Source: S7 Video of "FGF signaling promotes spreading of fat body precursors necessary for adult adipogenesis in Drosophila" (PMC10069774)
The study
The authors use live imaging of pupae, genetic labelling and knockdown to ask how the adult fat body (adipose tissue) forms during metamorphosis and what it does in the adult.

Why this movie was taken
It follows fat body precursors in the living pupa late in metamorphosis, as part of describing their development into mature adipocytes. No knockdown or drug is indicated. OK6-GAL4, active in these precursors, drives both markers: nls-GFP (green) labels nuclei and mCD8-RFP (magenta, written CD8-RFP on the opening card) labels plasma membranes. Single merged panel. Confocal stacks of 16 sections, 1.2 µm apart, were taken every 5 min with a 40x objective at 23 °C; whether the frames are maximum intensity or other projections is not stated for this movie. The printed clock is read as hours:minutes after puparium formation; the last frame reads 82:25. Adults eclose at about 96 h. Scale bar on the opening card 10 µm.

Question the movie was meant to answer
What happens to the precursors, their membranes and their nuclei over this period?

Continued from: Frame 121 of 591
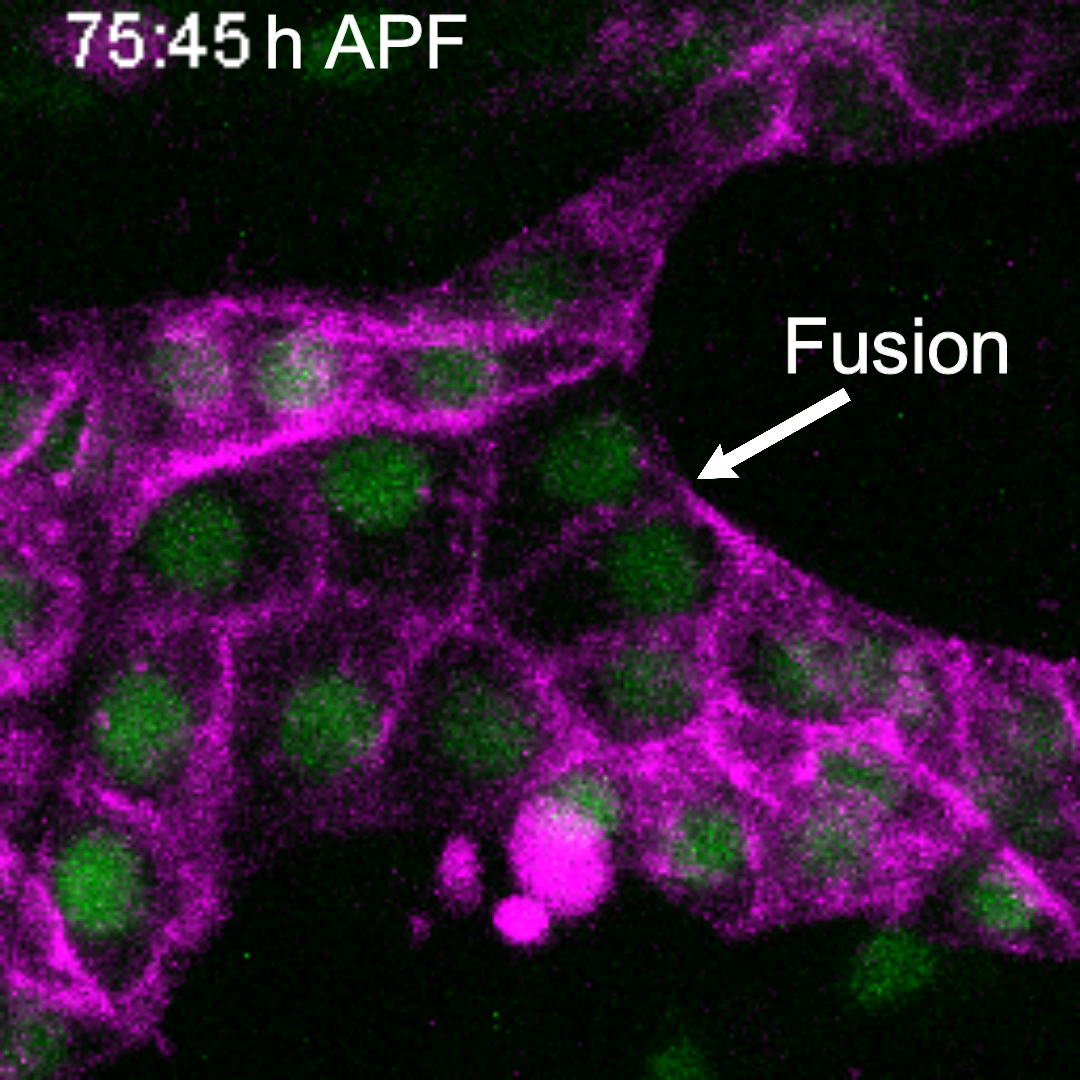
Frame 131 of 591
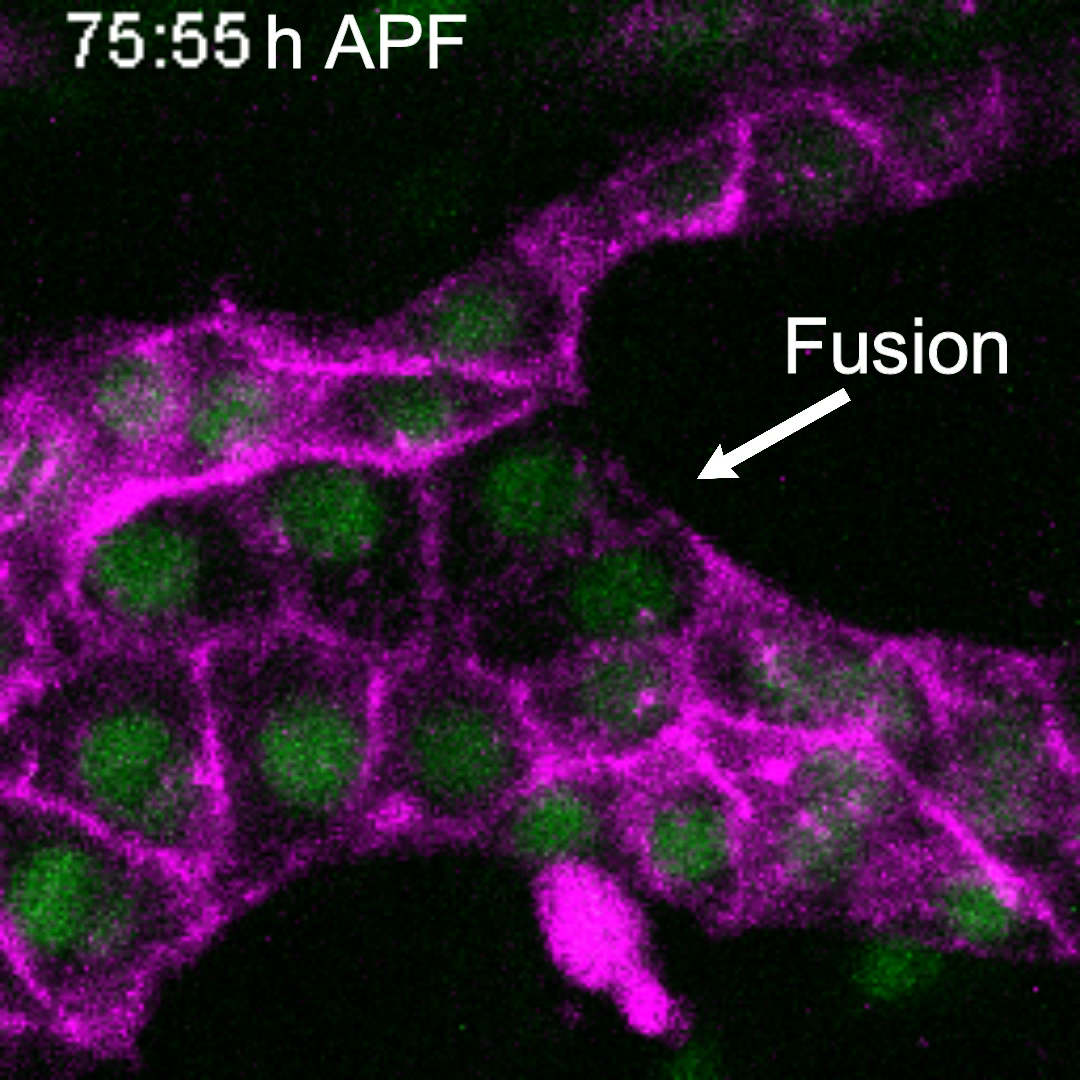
The two precursors at the marked site have probably begun sharing cytoplasm, because the wall between them is breaking up. At 75:50 a weak, patchy line of mCD8-RFP still joins the free margin to its inner stretch. By 75:55 only loose, irregular patches lie between the nuclei and no continuous line can be followed. Both nls-GFP nuclei persist, about 7 µm apart, so neither nuclear fusion nor division explains the change. The wall toward the next precursor in the same row, whose nucleus the compact body had covered, remains, and several boundaries in the row beneath sharpen, so a general loss of focus is unlikely. The patches could be remnants of a membrane fragmenting as pores widen. Local tilting remains possible: the sheet slides and stretches away from the crowded end during the last five minutes, and the free margin beside the pair also becomes patchy.

The compact body slips off the sheet and elongates, while the nucleus it had partly covered stays behind in the tissue. Its satellite swings around it but stays in contact, as a tethered fragment or material carried within one migrating phagocyte would.

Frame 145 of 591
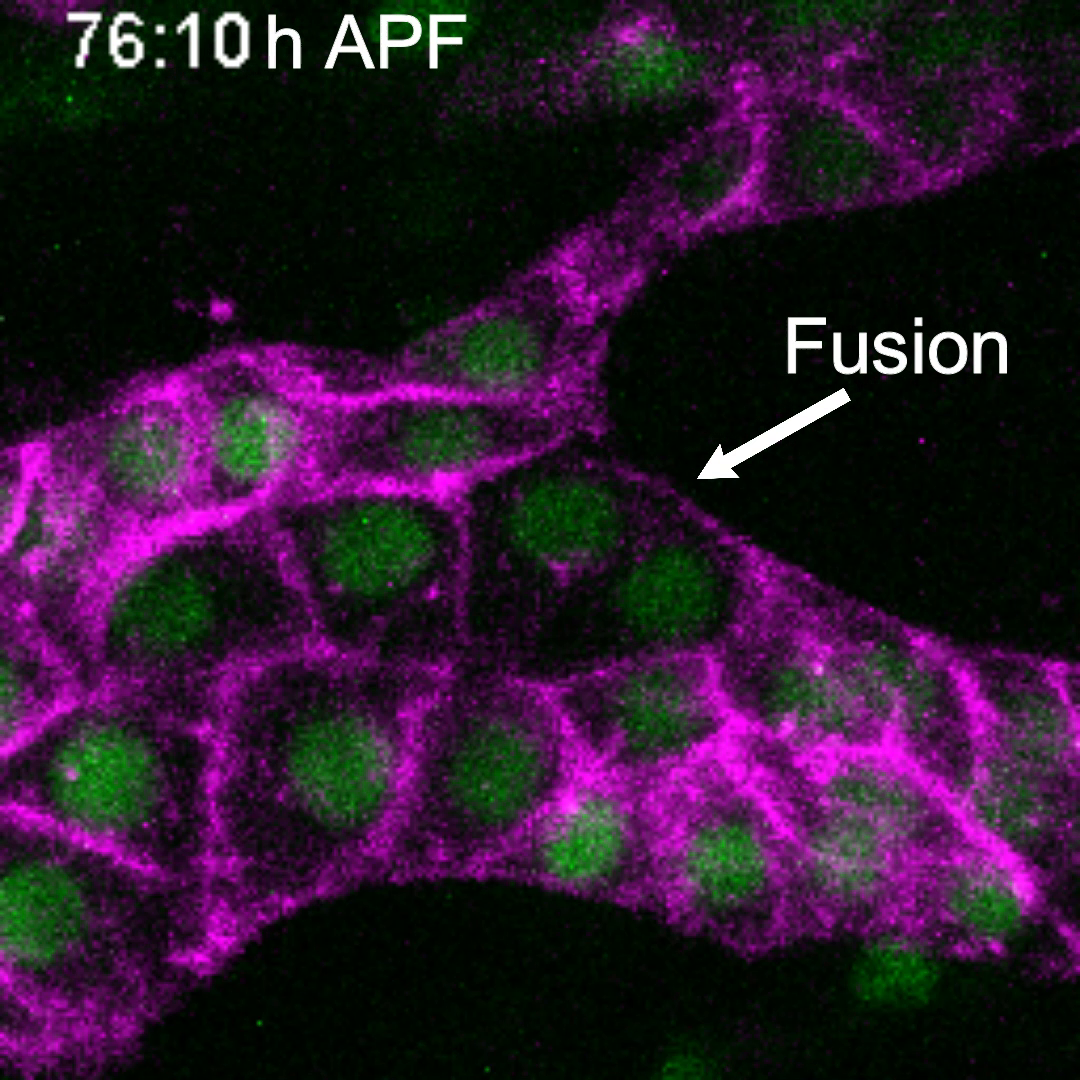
The two precursors at the marked site now look like one binucleate cell, and fusion has become the best explanation. A short inner stretch of mCD8-RFP wall is still visible at 76:00; by 76:05 no line remains between the nuclei, and none has returned at 76:10. Meanwhile the wall toward the same-row neighbour, patchy at 76:00 and 76:05, and the boundary along much of the inner side sharpen again. Tilt should have hidden and restored the shared wall as it did its neighbours. The fused membrane has probably been removed by vesiculation or endocytosis; a bright clump beside one nucleus at 76:10 could be a remnant. Both nls-GFP nuclei stay separate, about as far apart as before, so the cells have merged but their nuclei have not. The same-row neighbour has walls on both flanks, so it remains separate.

The compact body is gone by 76:00, leaving one small fragment in the cavity that disappears by 76:05, so it was not anchored to the tissue. On the outer margin, a small membrane body stays behind as the sheet slides away, so it was probably only weakly attached.

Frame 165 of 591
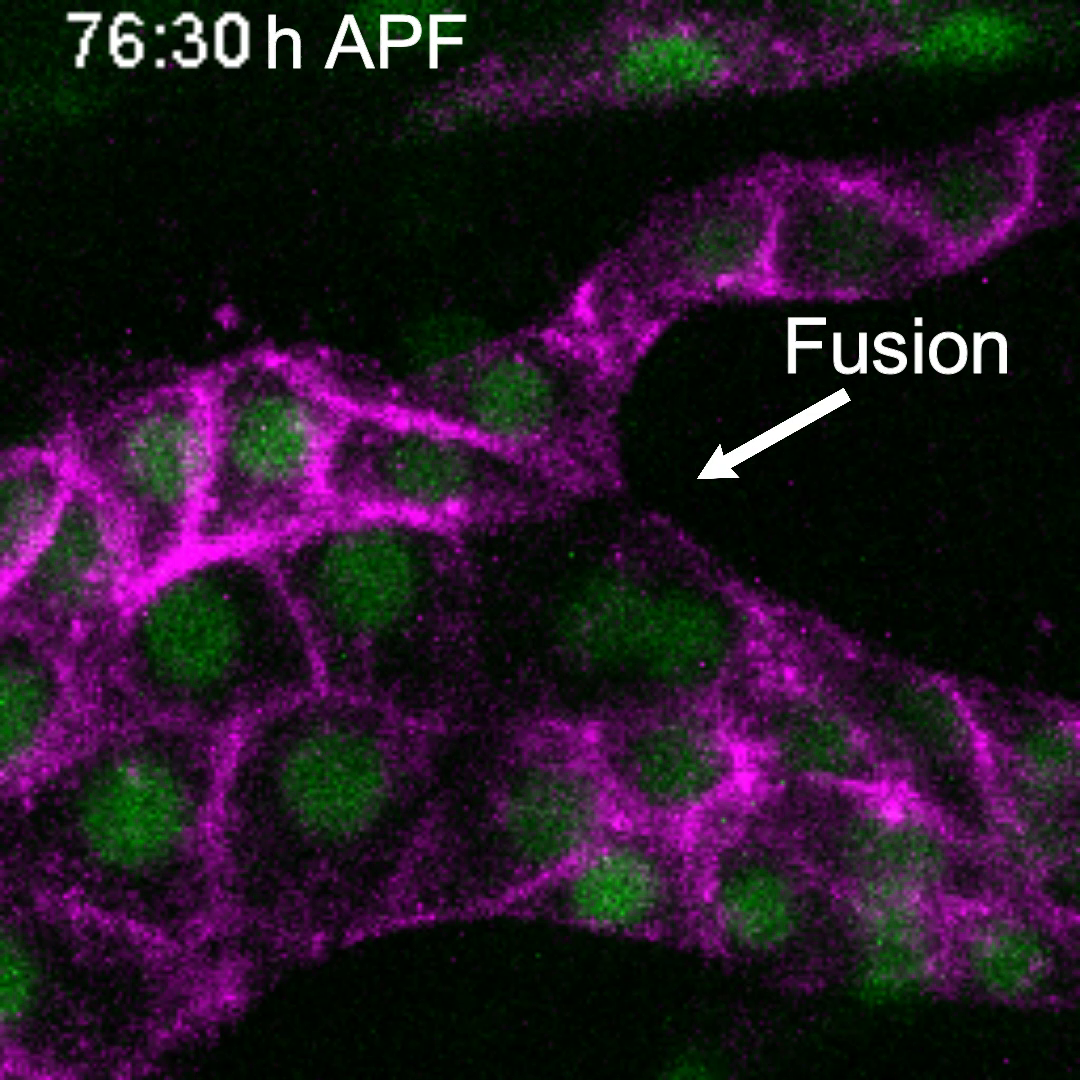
Within the fused cell, the two nuclei are coming together, which fits a shared cytoplasm with no wall to hold them apart. Their centres lie about 6.5 µm apart at 76:10 and about 4 µm apart only five minutes later; by 76:30 their nls-GFP outlines touch or overlap. The nucleus nearer the same-row neighbour does most of the moving, shifting farther than surrounding nuclei, so drift of the sheet alone does not explain it. Microtubule motors could be pulling the nuclei together; kinesin and dynein position nuclei in fly muscle (PMC4270490). Reshaping of the cell could also push them. That nucleus also dims, so it may be sliding to another depth and only overlapping its partner; nuclear fusion is not shown.

The wall toward the same-row neighbour fades at 76:20, reappears at 76:25 and is blurred again, so a third partner cannot be claimed. That neighbour's opposite wall also fades but returns clearly, again pointing to tilt. In the row beneath, a wall sharp at 76:15 stays diffuse afterward, making it another boundary to follow.

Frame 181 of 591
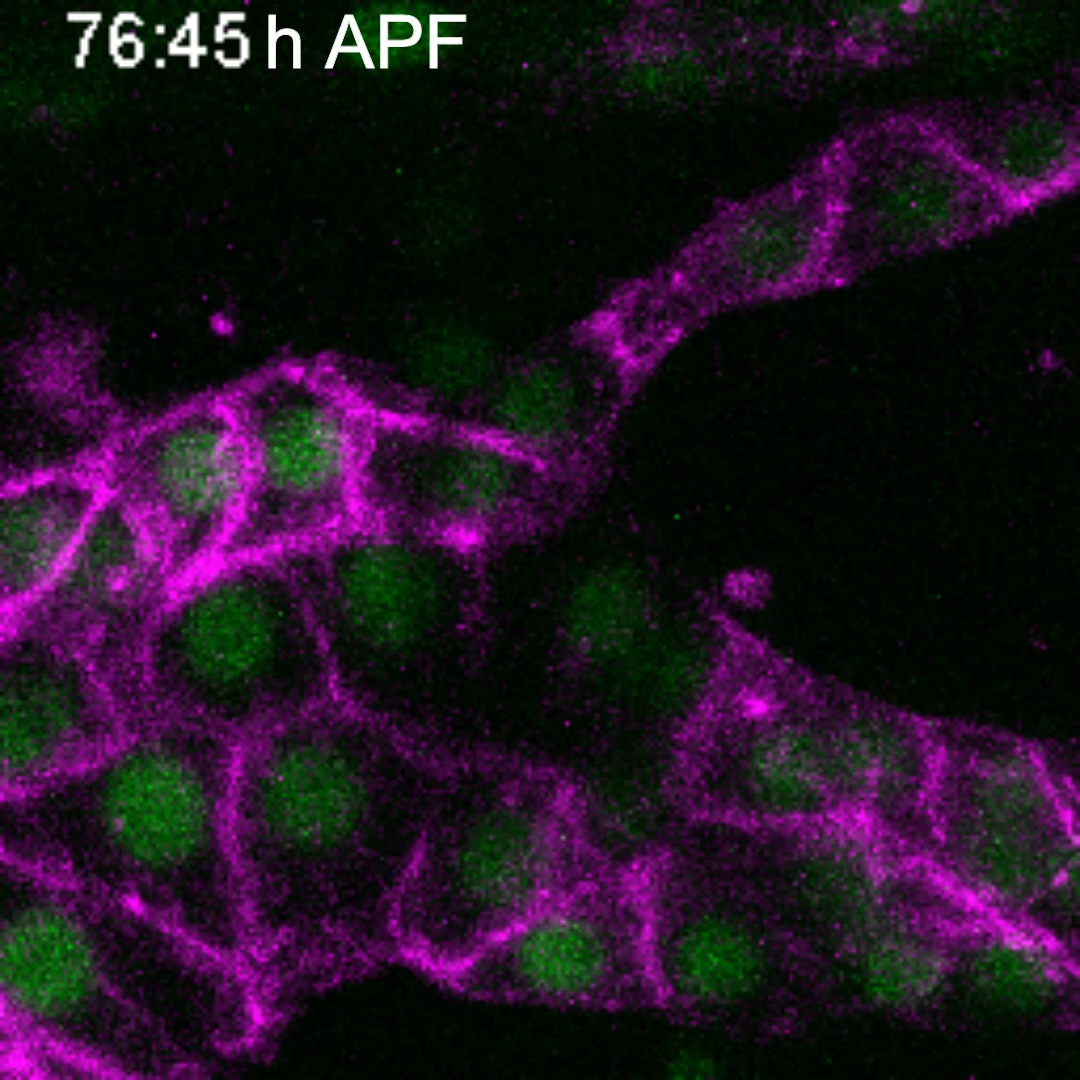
The fused cell keeps its two nuclei side by side but does not merge them. At 76:30 and 76:35 the nucleus nearer the same-row neighbour is the dimmer one; by 76:45 it is the brighter, while its partner fades and lies deeper into the sheet. Such a reversal fits two intact nuclei overlapping at different depths, which weakens any case for nuclear fusion. No mCD8-RFP wall has returned between them, about 40 minutes after its last trace disappeared, although by 76:45 boundaries in the row beneath sharpen into long lines, including the one left diffuse at 76:30, so that one was not fusion.

The same-row neighbour is probably still a separate cell. Its wall toward the fused cell is a clear thin line at 76:35, drops out at 76:40 and is back as a patchy strip at 76:45, as a tilting wall would be. A small precursor on the fused cell's inner side, outlined at 76:35, loses much of its outline by 76:45, but its nls-GFP nucleus dims too, so it probably sank out of the imaged depth.

The neck joining the crowded arm to the sheet shifts and thins, so tension or body movement is still deforming the tissue.

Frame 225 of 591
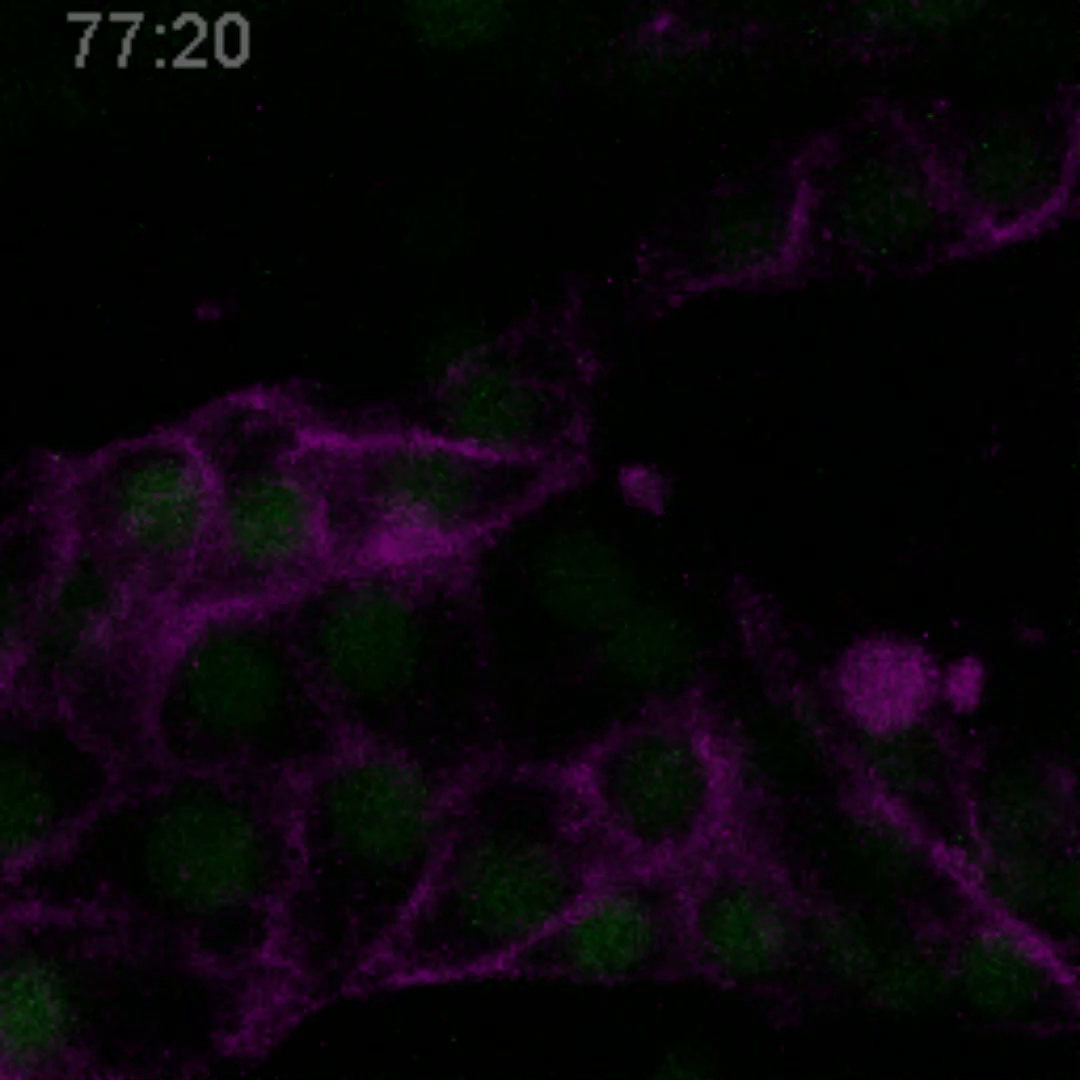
The fused cell has kept two separate nuclei in one cytoplasm to the end of this sequence, about 75 minutes after the last of the shared wall was lost. The nuclei stand clearly apart at 76:50 and 76:55, blur at 77:00 and are distinct again by 77:10, and no continuous mCD8-RFP wall returns between them. This makes cytoplasmic fusion the best reading and argues against nuclear fusion, with the earlier overlap being two nuclei passing at different depths.

The same-row neighbour did not join. Its wall toward the fused cell is missing at 76:50 and 76:55, but by 77:05 a continuous line again runs the full height between them and it stays visible afterward. The small precursor beneath the fused cell also returns by 77:05, its nls-GFP nucleus enclosed by strong membrane, so it had only sunk out of the imaged depth.

The neck to the crowded arm looks broken at 77:05 but shows as a thin strand at 77:10, so it has tilted or been stretched, not severed. A rounded mCD8-RFP-rich body with a satellite appears by 77:15 beside the opposite margin, possibly another loose body. The final dimming of both markers, with the clock unchanged, is an editing fade.

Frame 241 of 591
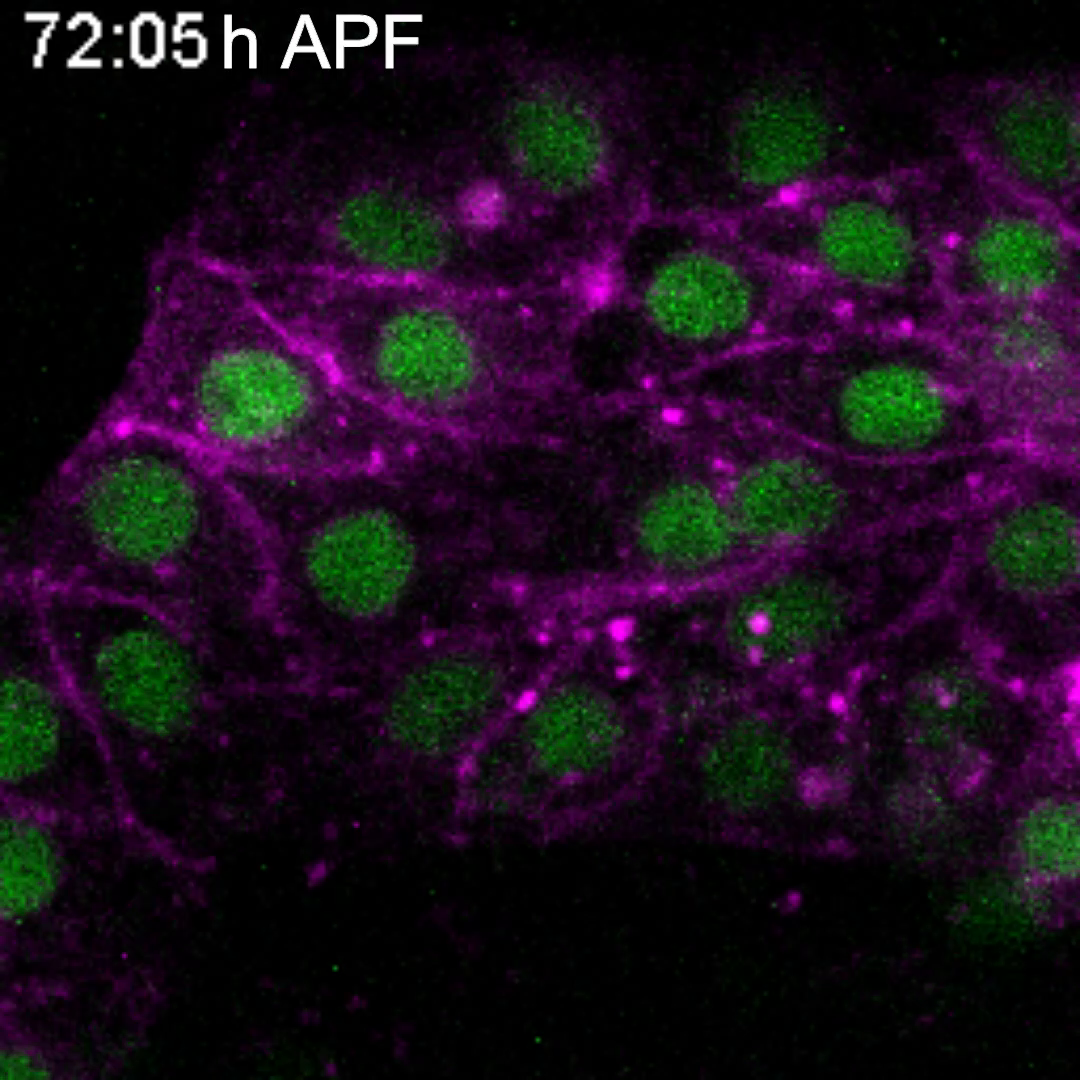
The clock has jumped back to 72:05, so this is a second sequence, an earlier stage in another region or animal, and not a later state of the binucleate cell. Here too the precursors already form a continuous sheet, but many are drawn out along one axis, perhaps still spreading or under tension. Some are clearly mononucleate: a spindle-shaped cell has thin mCD8-RFP walls along both sides of its single nls-GFP nucleus, and a wedge-shaped one at the free edge is also walled off.

Just beneath the spindle-shaped cell, two nuclei touch with long walls on either side but no distinct wall between them. They may already share a cytoplasm, through earlier fusion, division without cytokinesis, or only apparent overlap at different depths. A nearby nucleus toward the free edge has no clear wall separating it from this pair, making it a possible partner to follow.

Many bright mCD8-RFP puncta dot the sheet, probably endocytosed membrane or debris. Two dark round spaces beside one nucleus could be vacuoles, early lipid droplets or gaps between cells.

